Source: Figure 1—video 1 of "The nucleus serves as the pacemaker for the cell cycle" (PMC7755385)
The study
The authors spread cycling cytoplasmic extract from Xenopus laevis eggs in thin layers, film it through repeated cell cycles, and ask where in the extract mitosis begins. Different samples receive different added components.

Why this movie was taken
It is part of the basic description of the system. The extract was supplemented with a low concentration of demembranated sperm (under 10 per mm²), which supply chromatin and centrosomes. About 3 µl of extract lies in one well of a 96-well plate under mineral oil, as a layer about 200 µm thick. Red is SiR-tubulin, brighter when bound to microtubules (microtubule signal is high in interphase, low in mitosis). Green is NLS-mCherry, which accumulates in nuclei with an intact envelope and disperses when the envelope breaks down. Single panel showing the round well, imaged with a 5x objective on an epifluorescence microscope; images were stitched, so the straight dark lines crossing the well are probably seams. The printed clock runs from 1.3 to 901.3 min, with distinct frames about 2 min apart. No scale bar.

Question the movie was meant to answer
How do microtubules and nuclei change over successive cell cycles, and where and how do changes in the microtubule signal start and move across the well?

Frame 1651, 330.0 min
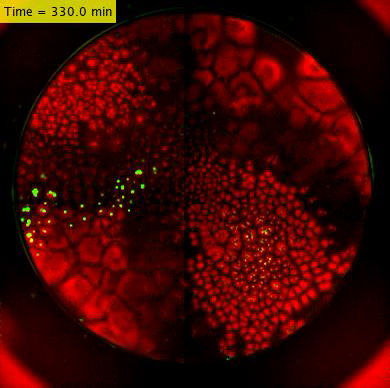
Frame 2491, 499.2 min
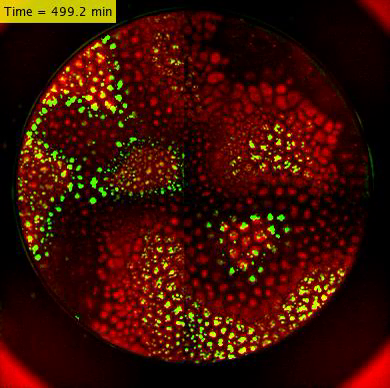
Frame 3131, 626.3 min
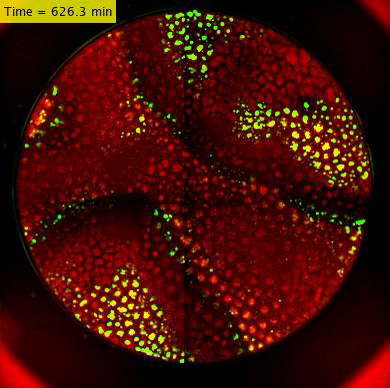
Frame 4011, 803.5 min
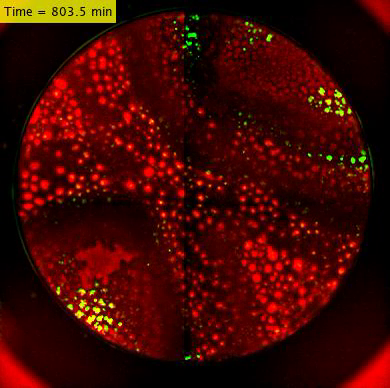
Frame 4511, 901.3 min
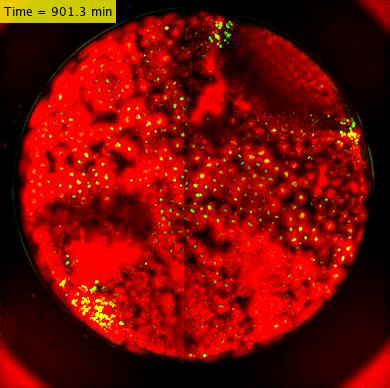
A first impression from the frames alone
A dark band that stops moving: possible standing border between mitotic-like and interphase cytoplasm. Seen: the lower-left front reaches this arc by about 774-799 min, with faint NLS-mCherry spots along its rim. The band then stays microtubule-poor at nearly the same place and shape through 825, 853 and 878 min, and is still recognizable at 901 min, while cytoplasm on both sides gains SiR-tubulin. Earlier dark bands moved on or refilled within one cycle. Established: a bistable Cdk1 switch can hold two states, and a front between them can stall when neither wins. Inference: the arc could be cytoplasm caught at high Cdk1 beside interphase cytoplasm. The main alternative is depletion, with motors pulling microtubules into the neighbouring patch and bodies.

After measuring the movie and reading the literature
Last mitotic wave stops; dark band refills
In one well of ageing frog-egg extract, the last wave of cell division in one corner stopped at the edge of cytoplasm that had already quit dividing (11 of 12 directions checked), and the dark band it left regained its microtubules within about half an hour, so it was not visibly stuck in mitosis.

The first reader saw a dark arc at lower left that seemed to freeze after 774-799 min and proposed cytoplasm held in mitosis beside interphase cytoplasm. The front does stop. The lasting mitotic state is not supported. No Cdk1 reporter, total-tubulin marker or inhibitor is available, so neither kinase state nor cause can be tested here.

The arc begins as an ordinary mitotic wave. Tubulin falls to 23 units, like the three preceding mitoses, and only 3 of 17 nuclei inside keep their NLS signal. What is unusual is where the wave ends. Of 16 rays from its source, 4 meet the well wall; of the other 12, 11 halt 36-102 px short of the previous wave and one could not be scored. Along the central column the dip falls from 1.01 at y=198 to 0.13 at y=182, where the previous cycle gave 1.26. Just outside, 22 of 25 nuclei persist, whereas 0 of 15 persisted when the previous wave crossed. That cytoplasm had last divided near 734-744 min, so the wave arrived 55-60 min later, longer than the preceding 45-50 min cycles. I infer that it had left the cell cycle and could not carry the wave.

The arc refilled slowly. Half-depth dwell was 27-38 min against 18-22 before. By 820-845 min tubulin was back to 91% of its earlier interphase level and by 895-902 min it was 91 against 54. It looks dark because the well's mean signal more than doubles and 9% of pixels reach the display ceiling, and because its rim lies on a stitch seam.

Some measurements weaken this reading. NLS spots returning inside the arc are scarcely above those over the nucleus-poor patch, so exit from mitosis rests on tubulin alone. Shallow dips of 0.12-0.19 appear outside the rim. Some previous-wave reaches may be overstated by late mixed dips. A rim body withdrew about 18 px, widening the gap, so mechanics contribute; but arc and patch brighten together, so transfer alone fails.

This is one event in one well, with a weaker unsettled parallel at upper right, and 0 of 5 other movies. The paper's figures for this extract stop at 420 min or cycle 10. The nearest paper opened, PMC7314552, treats competing mitotic waves, and the passages read do not describe this halt. Ageing oscillators are known, so the halt is an unsurprising end-of-life behaviour, clearly seen once.

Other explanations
1. Standing high-Cdk1 band (first reader): about 5%. For: the front does stop, recovery is slow, and NLS return is not clearly above background. Against: tubulin returns to 91% of its interphase level by 820-845 min and then exceeds it, where a held M phase predicts about 23.
2. Mechanical depletion as sole cause: about 8%; as contributor to residual darkness about 50%. For: a tracked rim body withdrew about 18 px and the patch brightens beside the arc. Against: the band begins as a travelling front of normal trough depth in which 14 of 17 nuclei lose NLS; flow is near zero after 820 min; arc and patch brighten together and summed lower-left signal rises from 846 to 2027 thousand units. Depletion was not tested directly.
3. Seam and display clipping as sole cause: about 4%; both exaggerate the rim. Against: the halt is measured as a log ratio, in which a fixed seam largely cancels, and occurs on rays in many directions.
4. Collision or refractory tail of another wave: about 8%. For: earlier lower-left waves ended in collisions farther out, and a few previous-cycle ray times (779-793 min) are mixed with later dips, so those outer reaches may be overstated. Against: no opposing front reaches the rim at 790-814 min, and at least 55 min had passed.

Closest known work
Nearest: PMC7314552 (opened, keyword passages): mitotic waves in Xenopus extract start at nuclei and compete until the fastest pacemaker entrains the system. Same waves; the passages returned describe no wave dying at an arrested border. Left as new: one event where a source still fires but its wave ends at cytoplasm that no longer responds.
PMC7755385 (opened): same movie; analyses early cycles.
PMC5922972 (opened, keyword passages): ageing droplet oscillators, energy-depletion model with stable low- or high-cyclin end states; no spatial halt.
PMC11237086 (opened, keyword passages): mitotic and apoptotic waves in tubes; mitotic arrest or apoptosis loses microtubules, whereas here they brighten.
PMC4764591 (opened, keyword passages): dynein-driven contraction and tearing of Taxol-stabilised networks; relevant to patch and rim motion, no cell cycle.
PMC3461022 (abstract only): pinned fronts in bistable networks, theory.

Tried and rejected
Repeated frames in the sampled stack: none. Seam: contributes to the rim, not the halt. Green bleed-through: median green over the saturated patch stays 0. NLS return inside the arc: first looked supportive (1 at 800 to 12 at 880 min in a wider box), withdrawn as proof after a background check. Optical flow during 640-660 and 740-768 min followed travelling fronts and was not used as material motion. Ray at -2 degrees: the previous wave was not tracked, so left unscored. Trough counts range from about 20 to 24 across the well, so waves had stopped entraining the whole well; cause not pursued.

